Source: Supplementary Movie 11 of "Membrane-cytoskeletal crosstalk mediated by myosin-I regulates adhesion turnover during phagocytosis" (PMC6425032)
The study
The authors present macrophages with antibody (IgG)-coated beads or flat IgG-coated surfaces, and ask what the membrane- and actin-binding motors myosin 1e and myosin 1f do in Fc-receptor phagocytosis.

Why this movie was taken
It gives a fast 3D live view of actin in a cell with a bead, to complement fixed cells and flat-surface assays. A RAW264.7 mouse macrophage expressing mEmerald-Lifeact (labels F-actin) is given 7 µm IgG-coated latex beads and imaged by lattice light sheet microscopy; no knockout or drug is described. The matching figure uses maximum intensity projections. Left: overview, F-actin magenta, bead green. Middle: enlarged view of the bead region, same colours. Right: F-actin alone in the enlarged view, inverted grey (dark = more signal). The printed clock runs from 00:00 to 07:20 (taken as minutes:seconds), about 11 s per frame. Scale bar lengths are not stated for the movie; the 7 µm bead can serve as a guide.

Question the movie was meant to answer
How is F-actin arranged around the bead, and how does that arrangement change over time?

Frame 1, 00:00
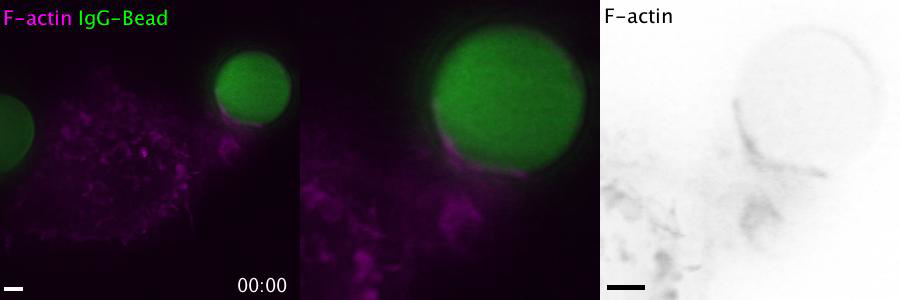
A RAW264.7 macrophage is starting to take up a 7 µm bead coated with IgG, and Lifeact reports where its actin is filamentous. In Fc-receptor phagocytosis generally, receptors bind and cluster on the IgG, and Src-family and Syk kinase signalling activates Rho-family GTPases. Arp2/3 and formins then build actin that pushes membrane along the particle, receptor by receptor, into a cup. The rim must eventually close while actin clears from the base so the phagosome can move inward. Myosin 1e and 1f can link this actin to the membrane, but neither is labelled here; the movie asks how the actin itself is arranged and moves.

At time zero the cell has already engaged the bead and made a shallow cup: a thin F-actin arc hugs the cell-facing side, roughly a quarter to a third of the visible outline. The arc is uneven, with a denser stretch and a small concentration at one end, which may be an advancing rim. The very faint outline around the remaining bead is probably bead signal or blur rather than cup. Behind the cup sits a separate F-actin patch, perhaps a ruffle or the stalk's cortex, and the cell body carries many puncta and short protrusions. Uptake is therefore early, with most of the bead still uncovered.

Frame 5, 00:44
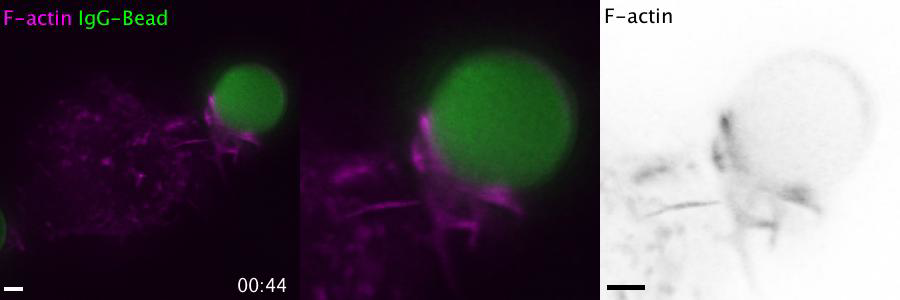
The macrophage is reinforcing the cup with new F-actin more than it is extending it. The Lifeact arc stays modest at first, then intensifies between about 00:33 and 00:44 into dense clumps at the two cup edges, while the stretch between them stays fainter and more diffuse. Measured against the bead, the edges have barely advanced. Receptor signalling is probably driving fresh assembly near the rim, though existing filaments could also be gathering there.

Some of this actin stands away from the bead: one edge projects as a flap, and clumps lie just outside the other. The patch behind the cup has resolved into folded, strand-like structures, favouring a ruffle over plain stalk cortex. A linear bundle, present in the cell body near the cup since 00:11, has reoriented and now runs toward it.

The bead has shifted roughly 1 µm, obliquely toward the cell. Actin or myosin-II-based pulling could do this, but a second bead beyond the cell sweeps past several times faster in nearly the same direction while the cell body stays put, so flow, settling or rolling may contribute.

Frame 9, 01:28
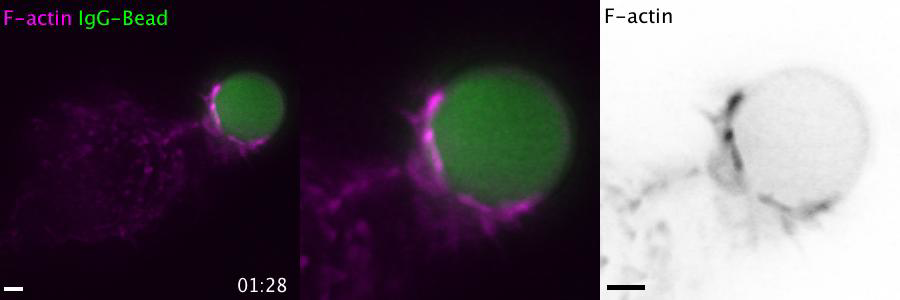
The macrophage is now extending the cup as well as reinforcing it. At the edge opposite the flap, on the side nearer the stalk, F-actin first concentrates into one dense clump (to about 01:06), then a thin arm runs from it along the bead, covering roughly 1 µm by 01:17. A small spike still points away from the bead. The other edge, a loose flap at 00:44, flattens into a thin band against the surface, probably as newly engaged Fc receptors zip membrane onto IgG. The cup now spans a little under half the outline.

Its actin is not a uniform sheet. By 01:28 the leading arm has broken into a dense tip, a punctum and a short rod, with a weak gap near the base. Discrete adhesion-linked actin sites, known as basal podosomes in other phagocytic cups (PMC13142426), could explain this.

The bead keeps shifting, by nearly 1 µm, toward the former flap. The long bundle seen at 00:44 vanished within about 11 s, so it is unlikely to be a stable pulling cable.

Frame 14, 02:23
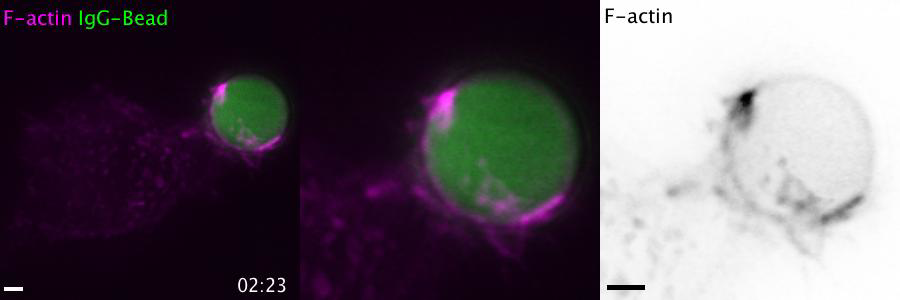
The macrophage is moving its actin toward the cup's advancing edges while the older cup behind them thins. The dense rods lining the cell-facing side at 01:28 fade to a faint, thin line by about 02:01, as F-actin builds into a compact clump at the stalk-side edge and a dense bar at the opposite edge, the former flap. Disassembly at the base with Arp2/3-driven assembly at the rim would explain this, though a changing cup orientation could contribute.

Both edges have gained roughly 1 µm, so the cup spans about half the outline. From about 01:50, F-actin also overlaps the bead's face, first as a row of dots, then as an irregular mesh of puncta with one small spot ahead. The projection merges depth, so this is probably cup climbing over the near or far surface. This front is punctate, strengthening the case for discrete actin sites rather than a smooth sheet, perhaps where receptor-bound membrane is anchored to actin.

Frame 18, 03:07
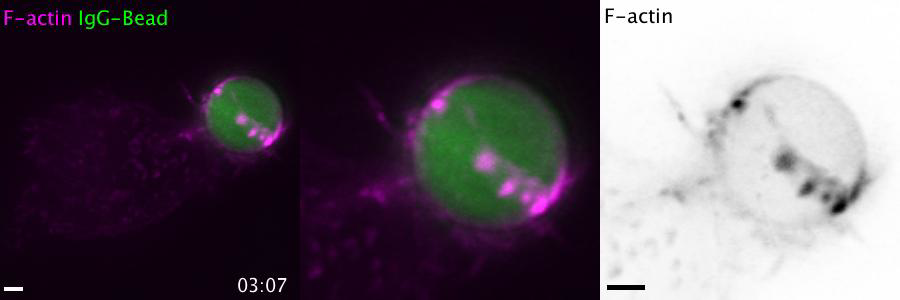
The macrophage is reorganising its advancing cup into a thin leading band followed by a row of discrete F-actin sites. The mesh over the bead's face first smooths into a faint, nearly continuous line linking the two edges (02:34), then fills in as a thin sheet with a concave front (02:56). Two denser spots already lie at the rear of that sheet, and within about 11 s they have sharpened and been joined by others, making roughly four foci, 0.5–1 µm across, just behind the front. The earlier mesh puncta, by contrast, cannot be followed into foci. These foci resemble the podosome-like actin "teeth" of other Fc-receptor cups, which depend on Arp2/3 and carry myosin 1e/1f at their tips (PMC8585483); neither is labelled here.

At the stalk-side edge, the large clump shrinks to one spot as a thin arm extends 1–2 µm ahead; the opposite edge gains about 1.5 µm. The front now crosses mid-bead, while the base stays nearly clear, supporting disassembly behind the rim. A beaded, filopodium-like strand also appears beside the cup from 02:45.

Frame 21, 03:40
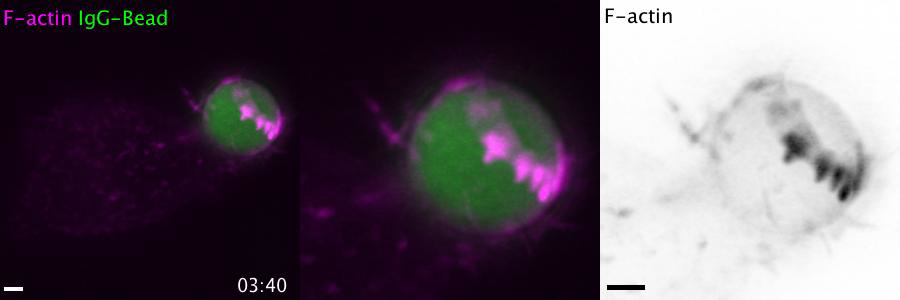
The macrophage is pushing its cup forward while its F-actin foci persist and travel with the front, so this 33 s step is advance rather than rebuilding. The four foci can be followed throughout; they enlarge, elongate into teeth tapering toward the base, and move about 1–1.6 µm relative to the bead, roughly 2–3 µm/min, keeping just behind a thin leading band. Their shared direction and similar pace suggest coupling; teeth on softer beads also move together, at about 5–6 µm/min on average (PMC8585483). The foci could move by assembling at the front and disassembling behind, or slide with the membrane; a rolling bead is not excluded, since its surface has no landmarks.

Between the innermost focus and the stalk-side edge, a thin strand broadens by 03:29 into a faint, ragged, spiky sheet, then into a two-lobed patch, probably Arp2/3-driven protrusion preceding focus formation. That edge's dense spot meanwhile disperses, and actin gathers further along the bead. The base remains nearly clear, so disassembly is probably keeping pace with advance.

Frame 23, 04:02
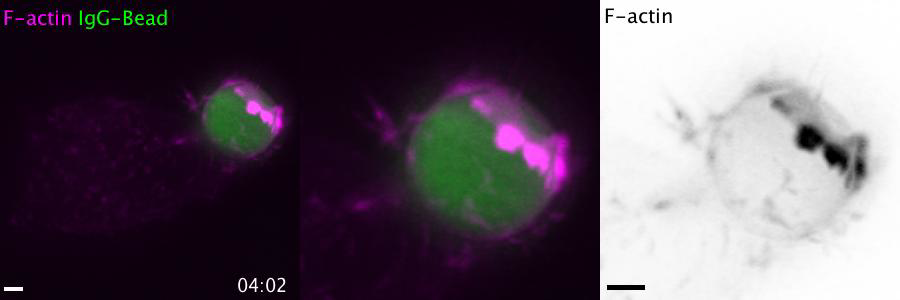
The macrophage is consolidating its separate F-actin foci into fewer, denser masses as the cup heads toward closure. The innermost focus loses its tapered tail by 03:51 and becomes a compact clump just over 1 µm wide. Its neighbours crowd together, and by 04:02 two have largely fused while the outermost has thinned to a strand. The innermost focus also moves about 1 µm in 22 s, near its earlier pace. A rim past the bead's equator must shorten, which would bring foci together; myosin-II, known to form rings behind such teeth (PMC8585483) but unlabelled here, could help. Continued Arp2/3 assembly probably adds actin, although overlap near the bead's curved edge exaggerates fusion and density.

Ahead of the foci, a faint sheet now reaches toward the bead's distal outline, and the two-lobed patch becomes a short, dense streak at the sheet's rear, consistent with focus formation behind thin protrusion. The edge beside the fused foci splits into parallel strands, probably a folded flap lifting off the bead. Faint threads over the base show that clearance there is incomplete.

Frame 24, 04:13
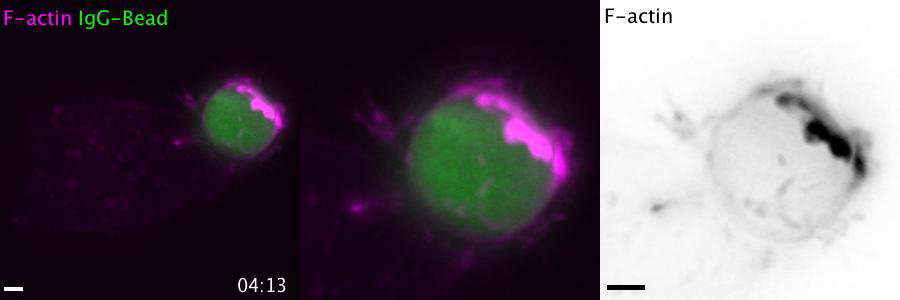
The macrophage is joining its separate F-actin sites into a nearly continuous arc as the cup moves toward the bead's distal side. The innermost focus and the fused pair, still separated by a narrow gap at 04:02, are now bridged by dense actin. The short streak farther along has lengthened and darkened into a band that almost reaches them. The broad, faint sheet ahead has narrowed into a denser strip, so thin protrusion is probably being filled with actin as the rim curves over the bead, though edge-on overlap also raises density there.

The rear of the innermost focus advances about 0.7 µm in 11 s, somewhat faster than before. It leaves a fainter lobe at roughly its old position, which favours assembly at the front with disassembly behind over sliding as an intact block. Beside the fused pair, the parallel strands condense into one dense spindle, suggesting that the flap is partly settling back. Sparse threads remain over the base, and closure is not yet visible.

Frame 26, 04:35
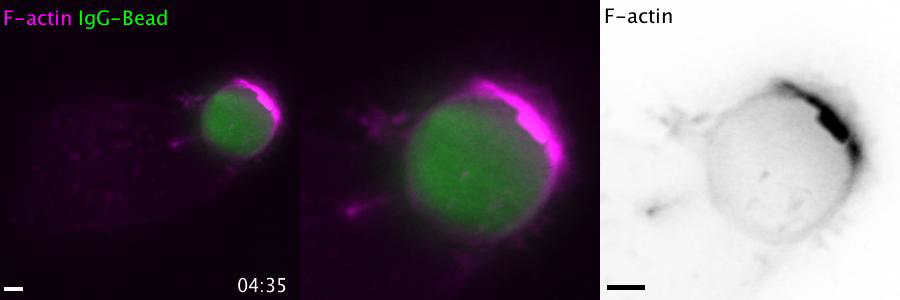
The macrophage is merging its remaining F-actin foci into one continuous arc as the cup's rim reaches the bead's distal side. By 04:24 the innermost focus and the fused pair have become a single wedge, and by 04:35 the lobes facing the base have shrunk to one compact block. The band toward the stalk-side edge has straightened and joined it, while a slight notch still separates the block from the opposite edge. The arc is now about 5 µm long. Its rear border has moved roughly 1 µm in 22 s, so disassembly behind the rim probably continues as the rim shortens. The arc is increasingly seen edge-on, which adds to its density and may hide individual foci.

The loose flap beside the former pair has disappeared, probably drawn in or disassembled. Threads over the base fade stepwise: a few curled remnants are still there at 04:24, and mostly faint spots by 04:35, so clearance is nearing completion. This could be a constricting rim, like the actin ring that teeth reorganise into in other cups (PMC13142426), but sealing cannot be judged from a projection.

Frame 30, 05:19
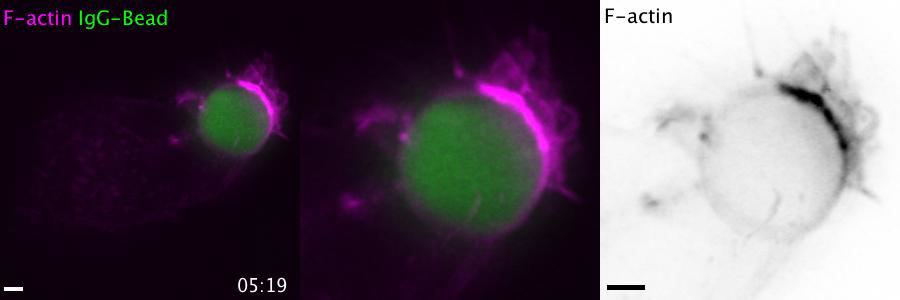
The macrophage is compacting its cup actin into one slim band on the bead's distal side while sending new protrusions outward from it. The block of former foci shrinks to a bump by 04:46 and merges into a smooth arc by 04:57. The arc then thins to a little over half a micrometre and shortens slightly. The rear border has nearly reached the bead's outline, so the rim is probably still converging as actin disassembles behind it, although an edge-on view also narrows the band. A distal actin cap built after enclosure, reported on soft beads (PMC13142426), could look similar, so sealing is still unresolved.

From 04:57, a faint F-actin ruffle rises beyond the band, becoming folded, looped sheets and spikes that extend at least 2 µm by 05:19. This membrane is pointing away from the bead, so it is probably surplus from the converging rim or Arp2/3-driven ruffling with no IgG to zip onto.

The bead moves about 0.3 µm toward the cell body, at the same slow pace it has kept since about 02:12, so the band need not be what moves it inward. Small puncta appear at its cell-facing edge, and a few fine strands return over the base.

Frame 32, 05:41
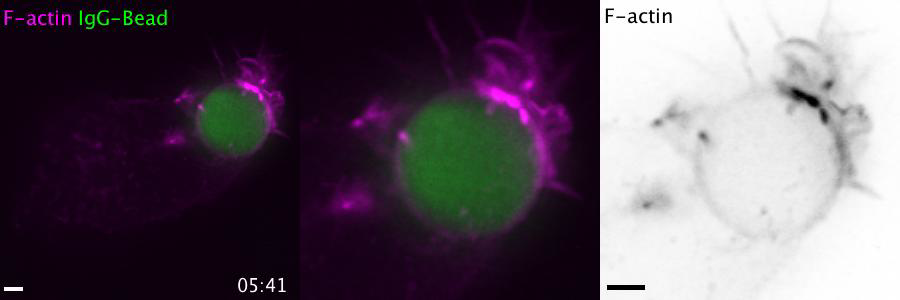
The macrophage has begun dismantling its cup actin, starting with the part of the rim farthest from the large ruffle. The band holds together until 05:30, though it is already thinning and becoming beaded. In the next 11 s that half fades to a diffuse strip, so the dense stretch drops from about 5 to under 3 µm and ends in a separate fragment about 0.5 µm long. General bleaching is unlikely, because the patches on the cell-facing side stay bright or brighten. Disassembly probably now outpaces Arp2/3 assembly there. In other phagosomes, such loss accompanies PI(4,5)P2 depletion around closure, but sealing itself remains unseen here.

Beyond the bead, assembly continues: the main ruffle rounds into a curved, sharp-edged fold, its neighbour becomes a thin, folded strand, and filopodium-like spikes lengthen. This suggests that actin is being lost locally at the rim rather than throughout the cell. A punctum at the bead's cell-facing edge also persists, so the base retains at least one actin site.

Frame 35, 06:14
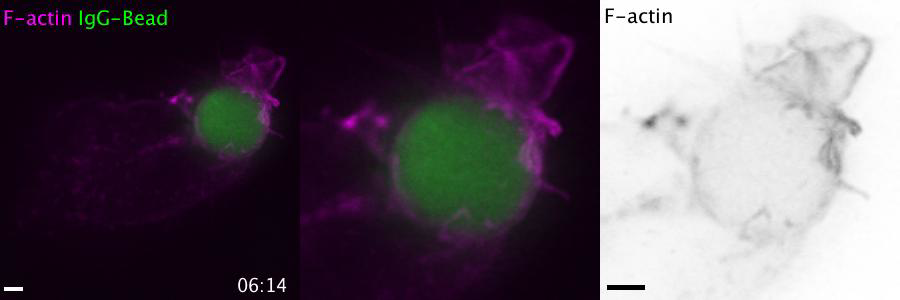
The macrophage is clearing the dense actin from its cup rim while building a large protrusion beyond the bead. The dense stretch breaks into a shorter beaded row by 05:52, a faint streak by 06:03 and scattered wisps by 06:14. Severing and depolymerisation probably outpace Arp2/3 assembly. The strip that faded first at 05:41 outlasts the dense stretch, so loss does not simply sweep along the rim.

The ruffle meanwhile spreads into a thin, folded veil with sharp edges, reaching about 4 µm from the bead, and its neighbour compacts into a stubby fold. Actin freed from the rim could supply this late growth, but the ruffle was already large before the rim broke up, and its total F-actin levels off after about 05:52 while the rim keeps losing actin. Rim loss is therefore not needed to start it.

Beside the remaining strip, a second actin line separates from 05:52, enclosing a lens-shaped gap that becomes a looped mesh. This may be the last opening seen obliquely, or a membrane fold; sealing remains unresolved. The punctum at the bead's cell-facing edge is gone by 06:03, so that site was not lasting, although fine new strands appear elsewhere on the bead.

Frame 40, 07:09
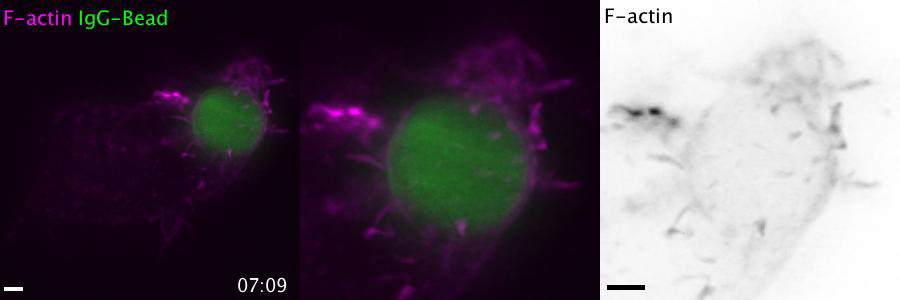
The macrophage is now withdrawing its veil and clearing the last dense rim actin, leaving short, scattered F-actin rods. The veil keeps a sharp edge until 06:25, softens into a diffuse mesh from 06:36, and dims mainly after 06:58, to a little over half its peak signal. A spike about 1.5 µm long persists from its corner, either a filopodium or a retraction fibre. Arp2/3 assembly in the veil has probably slowed.

The looped mesh at the rim folds into a hook and ring, then shrinks to a short, beaded rod by 07:09. Its gap disappears, which fits either a closing opening or a collapsing fold.

From 06:47, many rods about 0.5–1 µm long appear over the bead, changing position between frames, while others project beside it. They are probably microspikes on membrane covering the bead, though actin on the phagosome itself is possible. A faint cortical line along the bead's distal side runs into the cell margin, favouring enclosure without proving sealing. The cell-facing patch brightens into a beaded row, and a new folded, pointed protrusion several micrometres long grows from the cell margin well away from the bead from about 06:36–06:47. Rim loss is thus local, and the cell still builds protrusions elsewhere.

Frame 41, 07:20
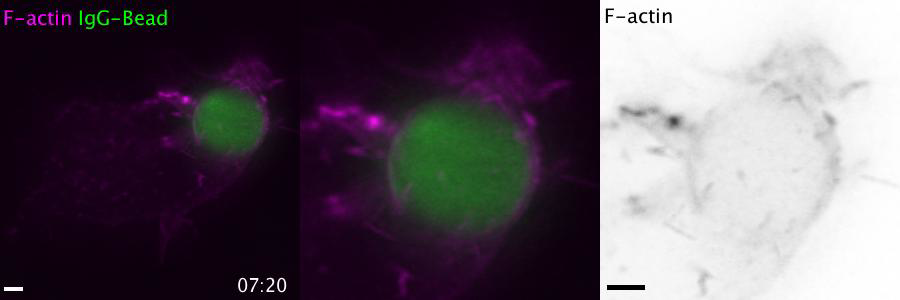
The macrophage ends the movie with its cup actin almost fully dismantled, leaving only fine, quickly changing F-actin around the bead. The last dense rod at the distal rim shrinks to a small spot on a thin, beaded line. Most rods over the bead fade or disappear within 11 s, as do the curved strands reaching its cell-facing side, so these structures turn over rapidly. The veil remains a faint mesh with short spikes at its corner.

Assembly continues locally beside the bead: in the cell-facing row, the dim punctum nearest the bead brightens almost in place while its neighbours blur into a strand. A faint line about 3 µm long also becomes clearer along the bead's cell-facing outline. It could be thin actin on the phagosome or a neighbouring strand lying against it.

The bead barely moves. Across the movie, discrete foci advanced, merged into an arc and then disassembled, consistent with completed uptake, although sealing was never directly shown.

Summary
In Fc-receptor phagocytosis generally, IgG-bound receptors signal for actin assembly that pushes membrane around a particle, while actin behind the rim is removed. This macrophage began with a thin, shallow F-actin cup on the bead's cell-facing side (00:00). It reinforced the cup edges (00:44), then extended them to about half the bead's outline by 02:23 as the older base thinned. From about 02:56–03:07, roughly four dense foci formed behind a thin leading band and advanced along the bead at about 2–3 µm/min. They crowded and fused (04:02–04:13), joining into one arc on the distal side by 04:35. Arp2/3 assembly at the front and disassembly behind probably drove this progress, with rim shortening bringing foci together. The arc thinned by 05:19, began breaking down by 05:41 and was nearly gone by 07:20, while a ruffle beyond the bead grew into a veil and then shrank and dimmed. The bead crept toward the cell at roughly 0.4–0.7 µm/min from about 02:12 to 06:47, without a clear jump when the arc formed. It ended near the cell margin, apparently enclosed, but sealing was never seen directly.

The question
The movie answers the question partly. It shows clearly that cup F-actin is uneven: dense, discrete foci sit just behind a thinner leading band, over a largely cleared base (03:07–04:02). It also shows the sequence over time: shallow arc (00:00), edge clumps and puncta (02:23), advancing foci, near-continuous arc (04:13–04:35), local disassembly (05:41) and near-absence (07:20). Early puncta were transient, whereas the innermost later focus stayed distinct for about a minute while moving. In other work such foci are podosome-like "teeth" that depend on Arp2/3 and carry myosin 1e/1f at their tips (PMC8585483), and teeth give way to an actin ring and, after enclosure, a distal cap (PMC13142426). Projection leaves the full ring, edge-on fusion and sealing uncertain, so the arc here could be closing ring, cap or both in turn. One cell without labelled myosin 1e/1f, receptors or membrane cannot show what the foci do or what controls them.

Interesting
First, the foci travel with the front, and one left a fainter lobe behind (04:13). This suggests renewal by front assembly and rear disassembly rather than sliding; confidence is moderate, because the bead could roll. Photoactivated actin on beads with surface landmarks would distinguish these.

Second, rim actin disappeared (05:41–06:14) while a veil grew to about 4 µm beyond the bead, then dimmed to about half its peak signal by 07:09. The ruffle started at 04:57, before the rim broke up, and another protrusion later grew from the cell margin away from the bead, so released rim actin is not needed to start such ruffles, though it may feed later growth. Surplus membrane from the converging rim remains possible. Membrane and PI(4,5)P2 reporters, photoconverted rim actin and acute Arp2/3 inhibition could test it.

Third, at the end, a beaded F-actin row on the bead's cell-facing side brightened while distal actin vanished. It could be a tether, a new protrusion or actin moving the phagosome inward, though the bead had nearly stopped by then. Its brightening is clear, but its function is unknown. Membrane and myosin-II labels, plus laser cutting of the row while tracking the bead, would help.

